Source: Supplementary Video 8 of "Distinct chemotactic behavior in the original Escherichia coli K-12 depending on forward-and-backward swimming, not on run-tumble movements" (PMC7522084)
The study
The authors compare the original K-12 strain ATCC10798 with its derivative W3110. The two differ at one residue of FliC, the flagellar filament protein: residue 87 is lysine in ATCC10798 (N87K) and asparagine in W3110. They examine filaments, motors and swimming.

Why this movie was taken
To compare swimming in strains carrying either form of FliC. Left: SHU102, which is ATCC10798 with its chromosomal fliC replaced by wild-type fliC. Middle: HCB1336/pYS10, a fliC-deletion strain with a plasmid encoding wild-type FliC. Right: HCB1336/pSHU61, the same deletion strain with a plasmid encoding FliC(N87K). Strain names are printed in the panels. Phase contrast, no fluorescent marker; the paper's swimming assays used liquid buffer in a chamber about 90 µm deep, at room temperature. The printed clock runs from 0.0 to 14.9 (no unit shown; taken as seconds) over 500 frames, so about 0.03 s per frame. Scale bar 50 µm.

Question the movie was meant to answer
How do cells of each strain swim and change direction, and does this differ with the form of FliC they carry?

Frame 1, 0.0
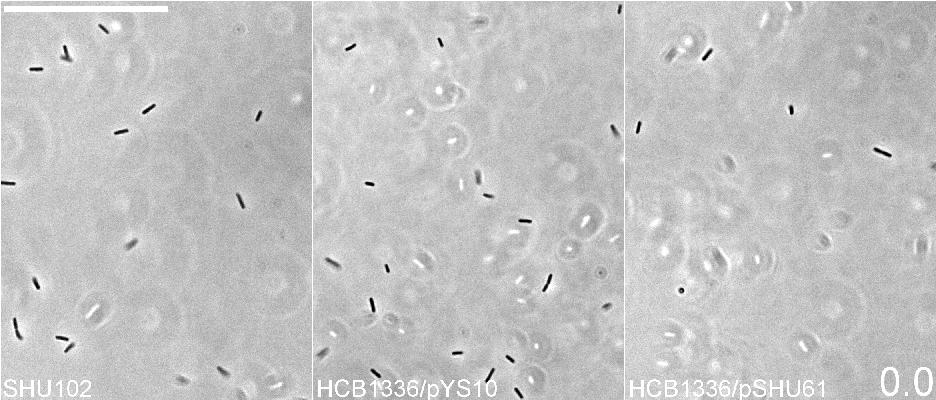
Each rod here is an E. coli cell that swims with several flagella, helical filaments built from thousands of FliC subunits and turned through a flexible hook by an ion-driven motor in the envelope. In typical E. coli, counterclockwise rotation gathers left-handed filaments into a bundle that pushes the cell in a run. When CheY-P switches one or more motors clockwise, their filaments change handedness and leave the bundle, so the cell tumbles and reorients. FliC must therefore pack into a filament stiff enough to give thrust yet able to switch helical form, and a lysine in place of asparagine at residue 87 could disturb that balance. The middle and right strains share a fliC-deletion host and test the two FliC forms directly, while SHU102 asks whether wild-type FliC supports normal swimming in the ATCC10798 background.

All three populations are dispersed as mostly single short rods with no common orientation. A few are longer or paired end to end, probably dividing. Sharp dark cells lie near focus and bright, ringed ones at other depths, so the cells occupy the fluid's volume; fewer are in focus in the N87K panel. Filaments are too thin to see here, and one instant cannot show who is swimming.

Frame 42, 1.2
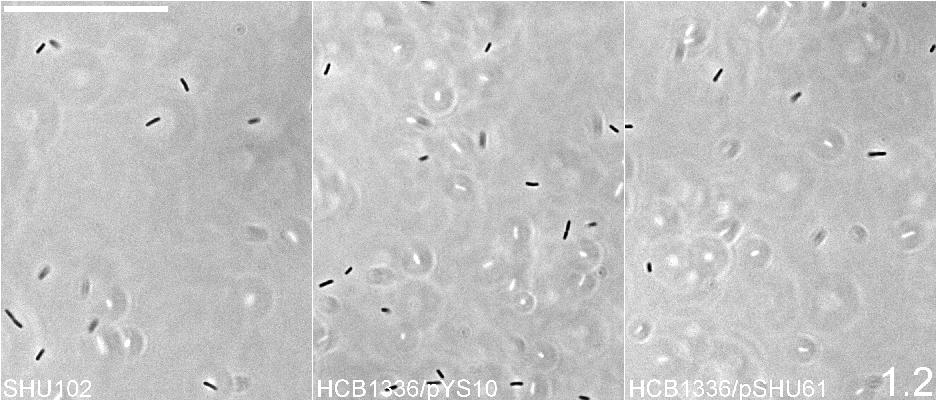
Wild-type FliC filaments are now converting motor torque into propulsion in both SHU102 and HCB1336/pYS10. One SHU102 cell runs nearly straight along its long axis for about 27 µm in 1.2 s, roughly 20 µm/s, as expected of a bundle pushing one pole. In HCB1336/pYS10, several cells run at roughly 13–14 µm/s. Another hardly moves for about 0.4 s while turning end-on, then runs off. This fits a tumble followed by bundle re-formation, although a short excursion in depth could look similar.

The N87K cells in focus mostly turn without getting far. They shift only about 2–7 µm, and the fastest about 12 µm, while some swing between lengthwise and end-on views within 0.2 s. That is too fast for Brownian rotation, so their motors probably are turning, but the filaments give little sustained, coordinated thrust. Altered filament helicity, frequent switching or short filaments could each explain this. With the shared host, the contrast points to FliC, but only a few cells have been followed so far.

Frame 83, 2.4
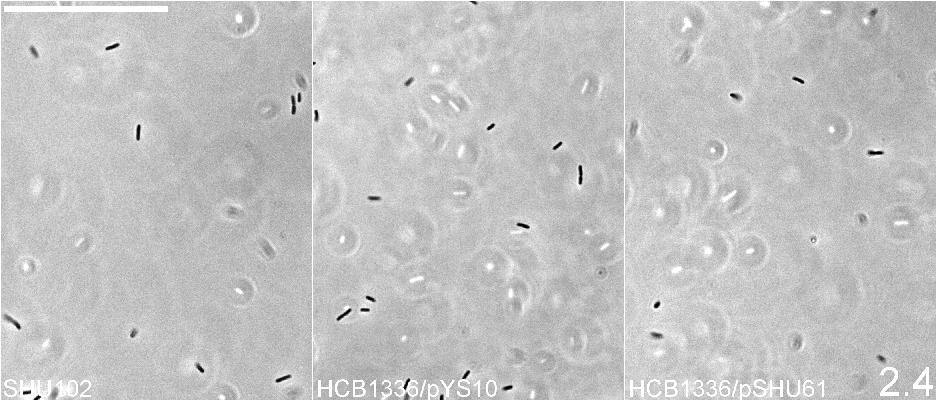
Wild-type FliC bundles now keep pushing while cells change course. A SHU102 cell bends from a steep to a shallow heading at about 20 µm/s without an obvious stop. In HCB1336/pYS10, one cell follows a half-circle at roughly 16 µm/s, its body swinging round with its path, while a paired, probably dividing cell runs nearly straight at about 14 µm/s. Such smooth curves suggest an intact bundle; drag near a chamber wall could bend the path, or one filament might briefly leave the bundle. Wild-type FliC does not make every cell run, though: another SHU102 cell creeps about 6 µm while slowly turning.

The N87K cells keep pointing in new directions, and two advance only about 5–8 µm. A third stalls end-on, then covers about 13 µm in 0.8 s with its body repeatedly lying across its path. N87K filaments can therefore give thrust, but the body is poorly aligned with it, from strong wobble or frequent tumbling. One paired cell neither moves nor turns, so is probably stuck or inactive.

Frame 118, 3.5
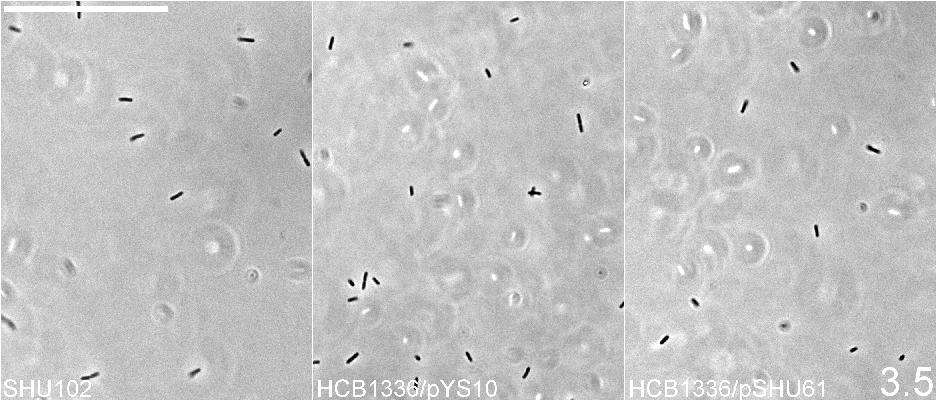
Torque from the rotating bundle is now probably acting against a nearby wall. Wild-type FliC cells in both strains curve mostly in one sense, counterclockwise as viewed, which weakens the idea that single filaments leave the bundle, since that should bend paths either way. Near glass, the bundle and counter-rotating body meet opposing drags that bend the path, and in H. pylori the sense flips when the motors reverse (PMC7834020). A shared sense therefore suggests motors turning the same way. One SHU102 cell turns from lengthwise retreat into a U-shaped run at about 19 µm/s, its body following the path. Several HCB1336/pYS10 cells arc at roughly 15 µm/s, though the paired cell still runs almost straight. Another SHU102 cell rotates steadily through more than 90° yet moves only a few micrometres, so active turning can occur with little net thrust.

Most followed N87K cells advance just 3–5 µm while their axes keep changing. One, however, covers about 14 µm, flipping between lengthwise and end-on views without stopping. That favours wobble over repeated tumbles in this cell, perhaps from a poorly formed bundle.

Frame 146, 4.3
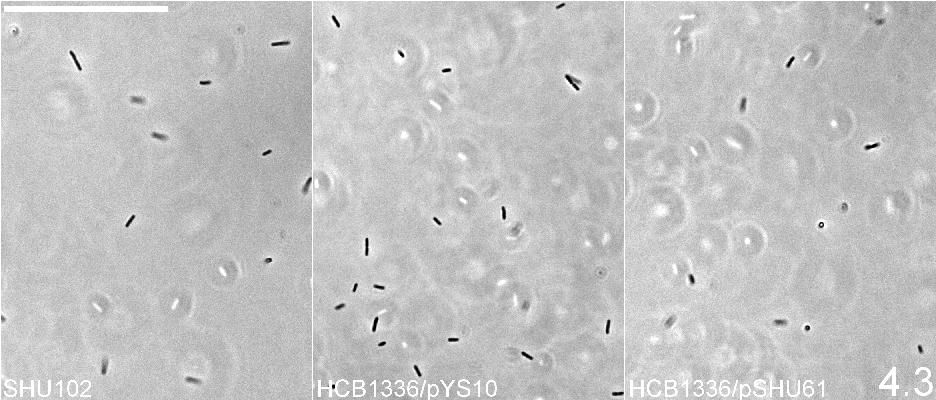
Wild-type FliC cells now show a likely full tumble-and-run cycle. One HCB1336/pYS10 cell swings repeatedly through about 90° while advancing at only 8–12 µm/s, then holds its axis along its path and speeds up to about 20 µm/s, as if the bundle had re-formed. The reverse occurs in SHU102: a cell runs about 8 µm, then almost stops and turns about 90° within 0.15 s, much sharper than the wall-type arcs. Probably CheY-P has briefly reversed some motors. Several HCB1336/pYS10 neighbours still curve counterclockwise at 12–16 µm/s, supporting wall drag.

One N87K cell covers about 16 µm at nearly 20 µm/s, so the mutant filament can deliver near wild-type thrust, at least sometimes. Its body swings across the path and comes end-on at regular intervals of about 0.24 s. Repeated tumbles should be irregular, so the body is probably rolling at about 4 turns per second while held across the swimming axis, driven by the counter-torque of its rotating filaments. Another rotates through more than 90° within about 2 µm, so poor alignment of thrust, rather than lack of motor torque, looks like the main defect.

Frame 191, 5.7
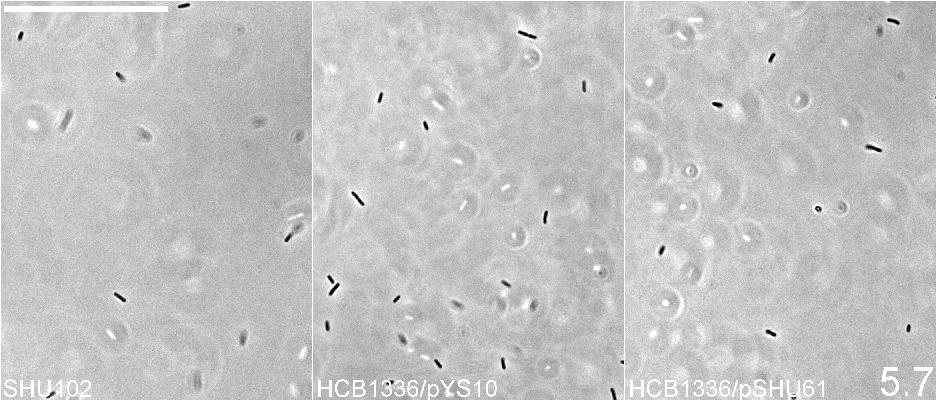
Drag near the wall still probably bends many wild-type FliC runs. In HCB1336/pYS10, one cell turns through at least 120° counterclockwise, its body following its path at about 14 µm/s. A neighbour runs almost straight and slightly faster while blurring out of focus, as expected if it leaves the surface. A SHU102 cell makes a similar counterclockwise arc at about 18 µm/s. The rule has an exception: a long SHU102 cell curves clockwise while losing focus, so some bends need another cause, perhaps a filament leaving the bundle. Another SHU102 cell, which had stalled after a run of about 9 µm, leaves nearly back the way it came, so a probable motor switch can reverse a run almost completely.

One N87K cell now sweeps along a counterclockwise arc at nearly 20 µm/s, so mutant filaments can give sustained thrust, with motors probably turning in the normal sense. Most others still advance only 4–8 µm while their bodies rotate widely. The paired N87K cell turns slowly by about 35° without travelling, so it is not rigidly stuck as I suggested; it may be inactive and drifting by Brownian rotation, or loosely attached.

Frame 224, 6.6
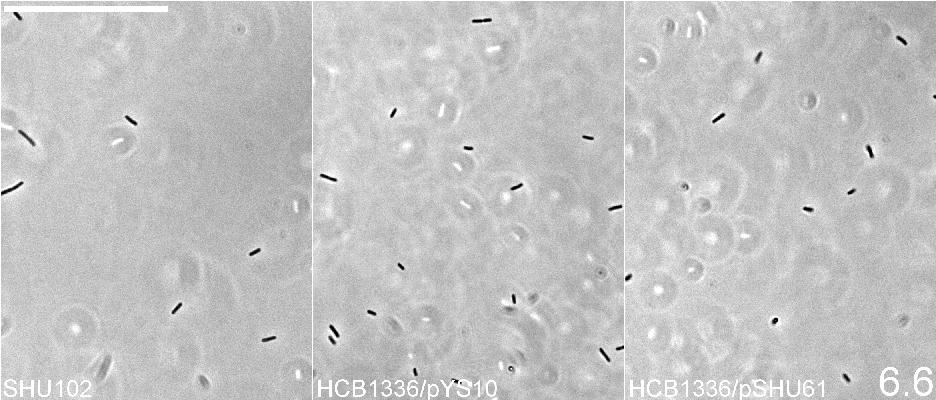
Wall drag probably still steers most wild-type FliC runs. Two HCB1336/pYS10 cells turn counterclockwise through roughly 100° at about 16–20 µm/s, and a SHU102 cell arcs the same way at about 20 µm/s, with bodies following their paths. A long SHU102 cell, probably the earlier exception, keeps curving clockwise as it returns to focus at about 17 µm/s. Such sustained bending argues against a brief filament departure; a bent body or three-dimensional path could explain it.

An HCB1336/pYS10 cell slows, turns end-on and barely advances for 0.3 s before creeping off on a new heading, consistent with a tumble.

The clearest N87K cell follows a smooth counterclockwise arc at about 15 µm/s while its body repeatedly turns end-on and across the path, which favours a working but off-axis bundle over repeated tumbles. Others move only about 3–5 µm while turning. The paired N87K cell now rotates steadily by about 50°, more than Brownian motion readily explains, so it probably is flagellated and active, contrary to my earlier suggestion.

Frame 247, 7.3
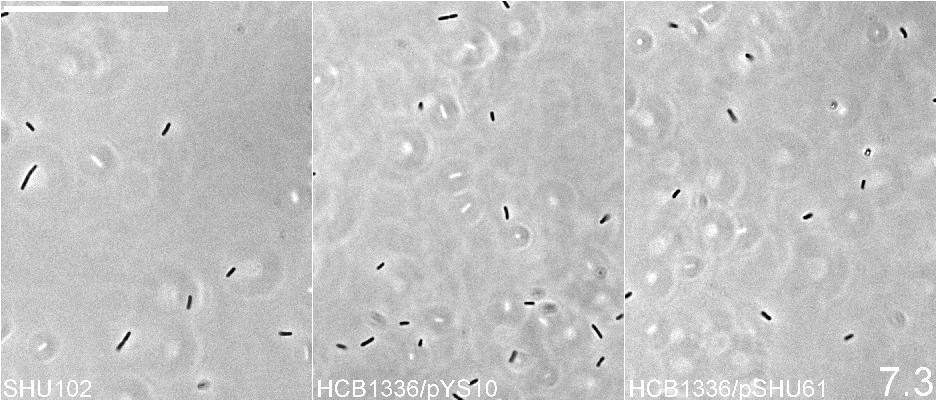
Wild-type FliC cells now show both outcomes of motor switching. One HCB1336/pYS10 cell barely advances for about 0.4 s while its body swings through roughly 90°, then runs off with its axis along a new path at about 15 µm/s, probably a tumble followed by bundle re-formation. In SHU102, a cell ends an 8 µm run by almost stopping and swinging about 50° within 0.1 s, perhaps as its bundle loosens. Others keep their bundles and turn counterclockwise through about 100° at 16–17 µm/s, as wall drag predicts. Still, another SHU102 cell creeps only about 4 µm with abrupt swings, so poor progress is not unique to the mutant.

One N87K cell travels about 12 µm along a nearly straight path at 16–17 µm/s with its body often lying across it. Repeated tumbles should scatter the heading, so this favours off-axis thrust. Most followed neighbours move 3–5 µm; one rotates steadily through about 90°, showing active turning with little net propulsion.

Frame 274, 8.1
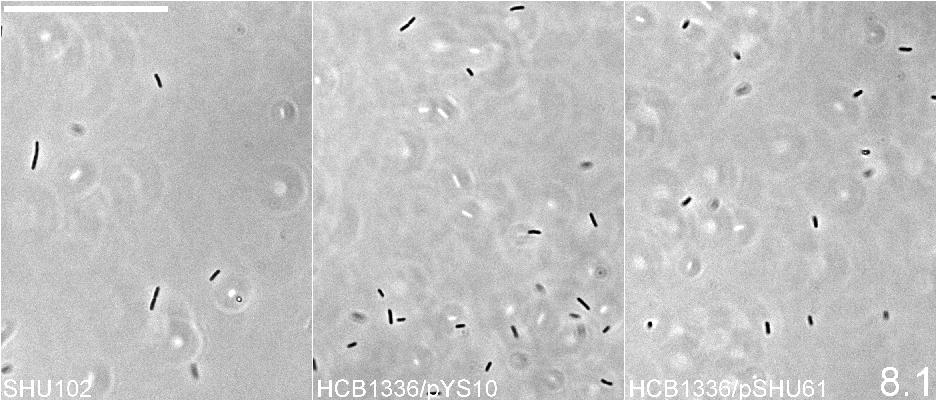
Wild-type FliC cells again show motor switching that breaks up thrust and then restores it. One SHU102 cell advances only 1–2 µm in 0.3 s while its body swings well past 90°, then runs off at about 20 µm/s along its new axis, a likely tumble and bundle re-formation. Its neighbour does the reverse, slowing after about 8 µm and turning end-on, though it may be heading into depth. One HCB1336/pYS10 cell swings widely for the whole 0.8 s within about 4 µm, suggesting a prolonged loss of bundling.

Other wild-type FliC runs still bend counterclockwise at about 13–20 µm/s. Two long SHU102 cells do so too, so length alone does not explain the earlier clockwise exception.

One N87K cell travels about 13 µm on a counterclockwise arc while its body, mostly lying across the path, comes end-on about every 0.27 s. This is nearly the rhythm seen in the fast mutant cell at 4.3, and strengthens the case for a body rolling crosswise to its thrust. Another rotates steadily through about 110° clockwise within 3 µm. Slow, steady rotation fits weak or misaligned filaments better than repeated tumbles.

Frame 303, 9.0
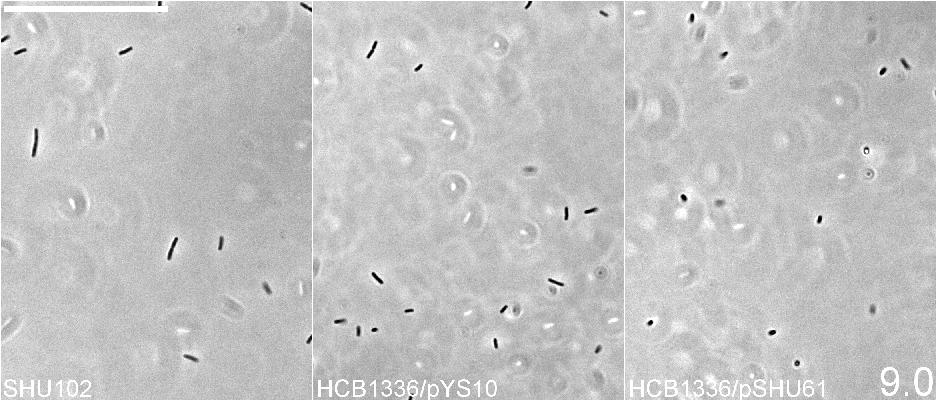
Wild-type FliC bundles again push cells along their own axes. A paired SHU102 cell runs almost straight at about 18 µm/s, while single cells in both wild-type strains turn counterclockwise through roughly 80–100° at 14–18 µm/s, as wall drag predicts. Thrust can still fail or go off-axis. The HCB1336/pYS10 cell that swung in place in the last interval does so again for the whole 0.9 s within about 3 µm. That is far too long for a typical brief tumble, so its filaments probably are not bundling, or it is loosely held to the glass. A short SHU102 cell rocks from side to side while advancing only 10 µm, so wobble is not unique to the mutant but seems rarer and milder with wild-type FliC.

Two N87K cells show the mutant version. One follows a counterclockwise arc at about 15 µm/s, its body sometimes lying across the path. The other keeps a nearly straight course at about 12 µm/s although its body flips by about 90° within 0.15 s. A full tumble should scatter that heading, so off-axis thrust remains likelier. Other N87K cells move only 1–2 µm while turning end-on.

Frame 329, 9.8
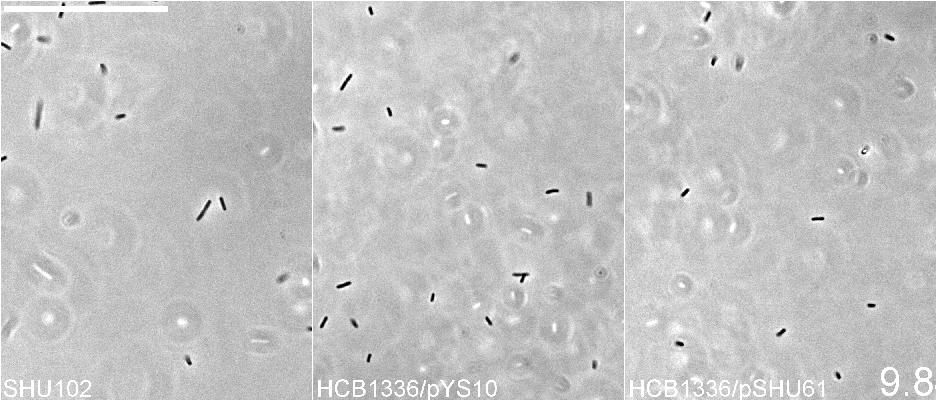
Motor switching or bundle loosening probably halts one wild-type FliC run, while other bundles keep working. A SHU102 cell swims about 7 µm in 0.4 s, then almost stops; its body swings by about 45° within 0.15 s and tilts again, a likely tumble. Another SHU102 cell gains projected speed as it comes into focus, as if levelling off after an approach from depth. Two HCB1336/pYS10 runs at about 14 µm/s converge without obvious deflection. However, one cell in each wild-type strain swings widely within about 3 µm.

Two N87K cells travel about 11–14 µm on gentle counterclockwise paths at 14–17 µm/s, their bodies often lying across them, again favouring off-axis thrust. Another turns counterclockwise through about 140°, then reverses by about 50°, all within 1–2 µm. That reversal tempers my preference for steady, uncoordinated thrust in cells that stay put; motor switching or loose attachment to glass could contribute.

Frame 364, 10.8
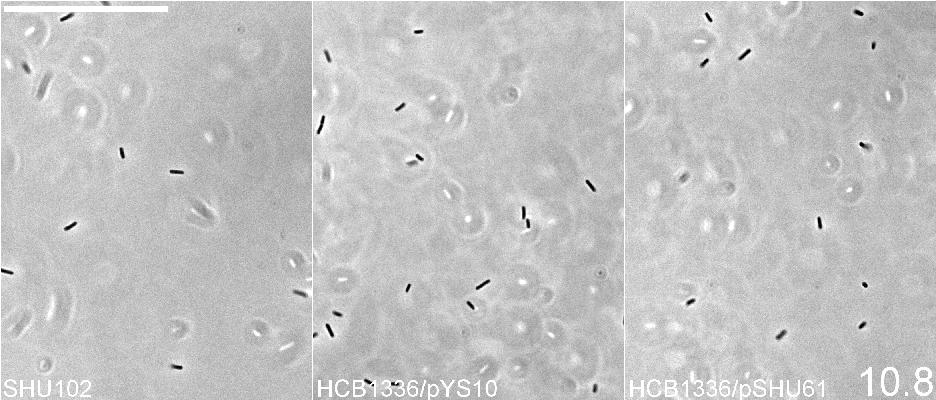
Close encounters do not necessarily dislodge a wild-type FliC bundle. Two converging HCB1336/pYS10 cells cross and part, the short one at about 17 µm/s and the long one at about 12 µm/s, with little change of course. In SHU102, a short cell passing a long neighbour keeps turning counterclockwise at about 18 µm/s. The long cell instead backs up and swings by about 60° within 0.15 s while losing focus. Its motors may have switched, or contact may have disturbed its filaments. The HCB1336/pYS10 cell that has swung in place since before 8.1 does so for another full second within about 4 µm, so its lack of progress is a lasting state rather than a series of tumbles.

Two N87K cells follow smooth counterclockwise arcs of roughly 85–110° at about 16 and 20 µm/s, although their bodies repeatedly turn end-on or across the path. Their speed and turning sense match wild type, so their motors probably turn in the normal direction while the thrust lies off the body axis; the turning sense does not reveal the filaments' handedness. Another N87K cell rotates steadily clockwise by about 80–90° within 1 µm, consistent with uncoordinated thrust or loose attachment.

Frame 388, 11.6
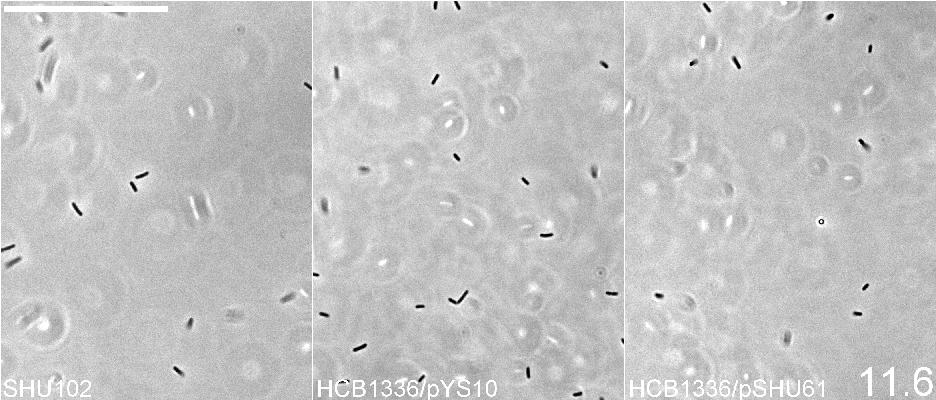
Wild-type FliC bundles keep giving aligned thrust, even during close passes. In HCB1336/pYS10, two cells pass side by side in opposite directions; one continues at about 17 µm/s, while the other turns counterclockwise through roughly 80–90° at about 12 µm/s, so neither bundle visibly fails. A different pair meets in a V and moves together at about 8–9 µm/s, perhaps slowed by contact. One SHU102 cell turns with little advance for 0.25 s, then accelerates along its new axis, probably as its bundle re-forms. Not all wild-type thrust is aligned: one HCB1336/pYS10 cell swings its body widely on a nearly straight 14 µm/s path.

Two N87K cells travel about 9–10 µm along nearly straight paths at 11–13 µm/s while their bodies flip across them or turn end-on, again favouring crosswise rolling over repeated tumbles. A third stops at about 11.3 and swims back nearly the way it came, so N87K motors or filaments probably switch too. Another stands end-on for about 0.35 s without leaving focus or shifting sideways. It is therefore not swimming into depth, and may be held by a pole. Earlier it wandered several micrometres, so any attachment is probably recent and can explain only part of the poor progress.

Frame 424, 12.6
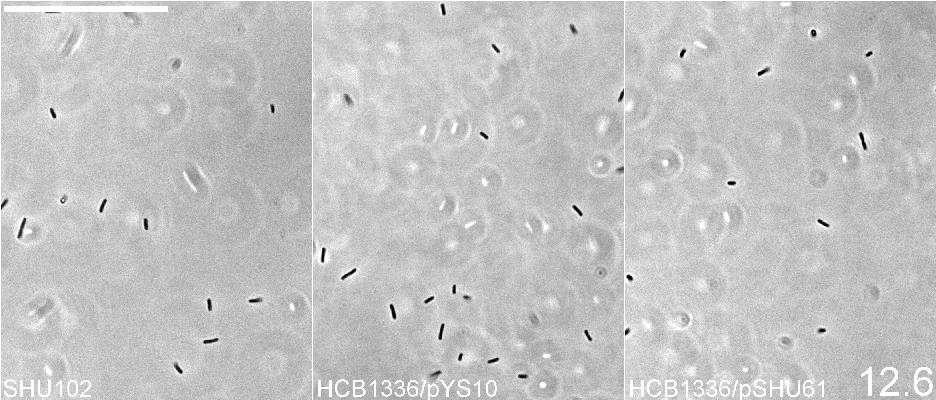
Probable motor switching briefly breaks and restores thrust in one wild-type FliC cell. This SHU102 cell runs at about 16 µm/s, slows to about half that while its body swings sharply, then regains about 15 µm/s along its new axis. Another SHU102 cell rotates counterclockwise by nearly 100° over about 7 µm, then turns end-on. In HCB1336/pYS10, one cell makes a roughly 130° counterclockwise arc at about 14 µm/s, again fitting wall drag, while another runs almost straight at about 18 µm/s. The V-shaped pair separates, its long member leaving at about 12 µm/s, so that contact was transient.

The N87K cell that had turned back reverses by nearly 180° a second time, 0.4 s after the first, then covers about 13 µm at about 15 µm/s, so an abrupt reversal and a sustained crosswise run can occur in one cell. Another travels about 14 µm at about 13 µm/s; both sometimes lie across their counterclockwise-bending paths, as off-axis thrust predicts. The end-on N87K cell lies down and rotates by about 45° with under 1 µm net shift, so it may be held by a pole for now. While it is held, its immobility says little about filament function.

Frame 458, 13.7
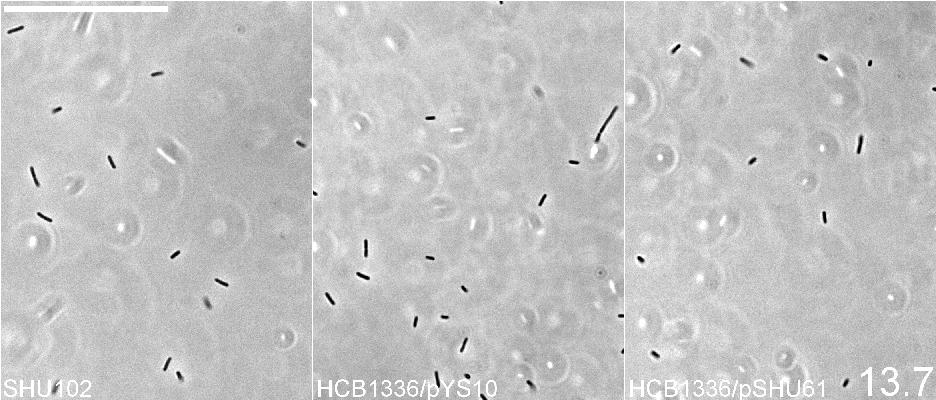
Wild-type FliC bundles keep pushing cells along their axes, mostly on counterclockwise arcs. One SHU102 cell turns through about 120° at 14–15 µm/s, and two HCB1336/pYS10 cells make similar turns of roughly 100° at 12–14 µm/s. A filamentous HCB1336/pYS10 cell about 15 µm long, probably a chain that has not separated, enters at about 13 µm/s, so its flagella can still push a body several times longer. Its leading end is bent, and by the end of the interval the bend is swinging to either side about every 0.2 s, as a bent body would when bundle torque makes it roll. Two SHU102 cells meet in an L and part without stopping; one bends clockwise, but this began before the meeting, so contact alone does not explain it. Another stalls for about 0.25 s, then backs up along its own axis and runs on at about 17 µm/s, so its thrust reverses without the body turning round, probably through motor switching. A further SHU102 cell barely advances, turns end-on, then backs away out of focus, a likely tumble.

Off-axis N87K thrust shows at two strengths: one cell arcs counterclockwise at about 18 µm/s, often lying across its path, while another keeps a nearly straight course at only 7 µm/s as its body flips repeatedly. A third travels about 6 µm, then stalls while still swinging, probably as its bundle loosens or its motors switch, so off-axis thrust is not the whole story.

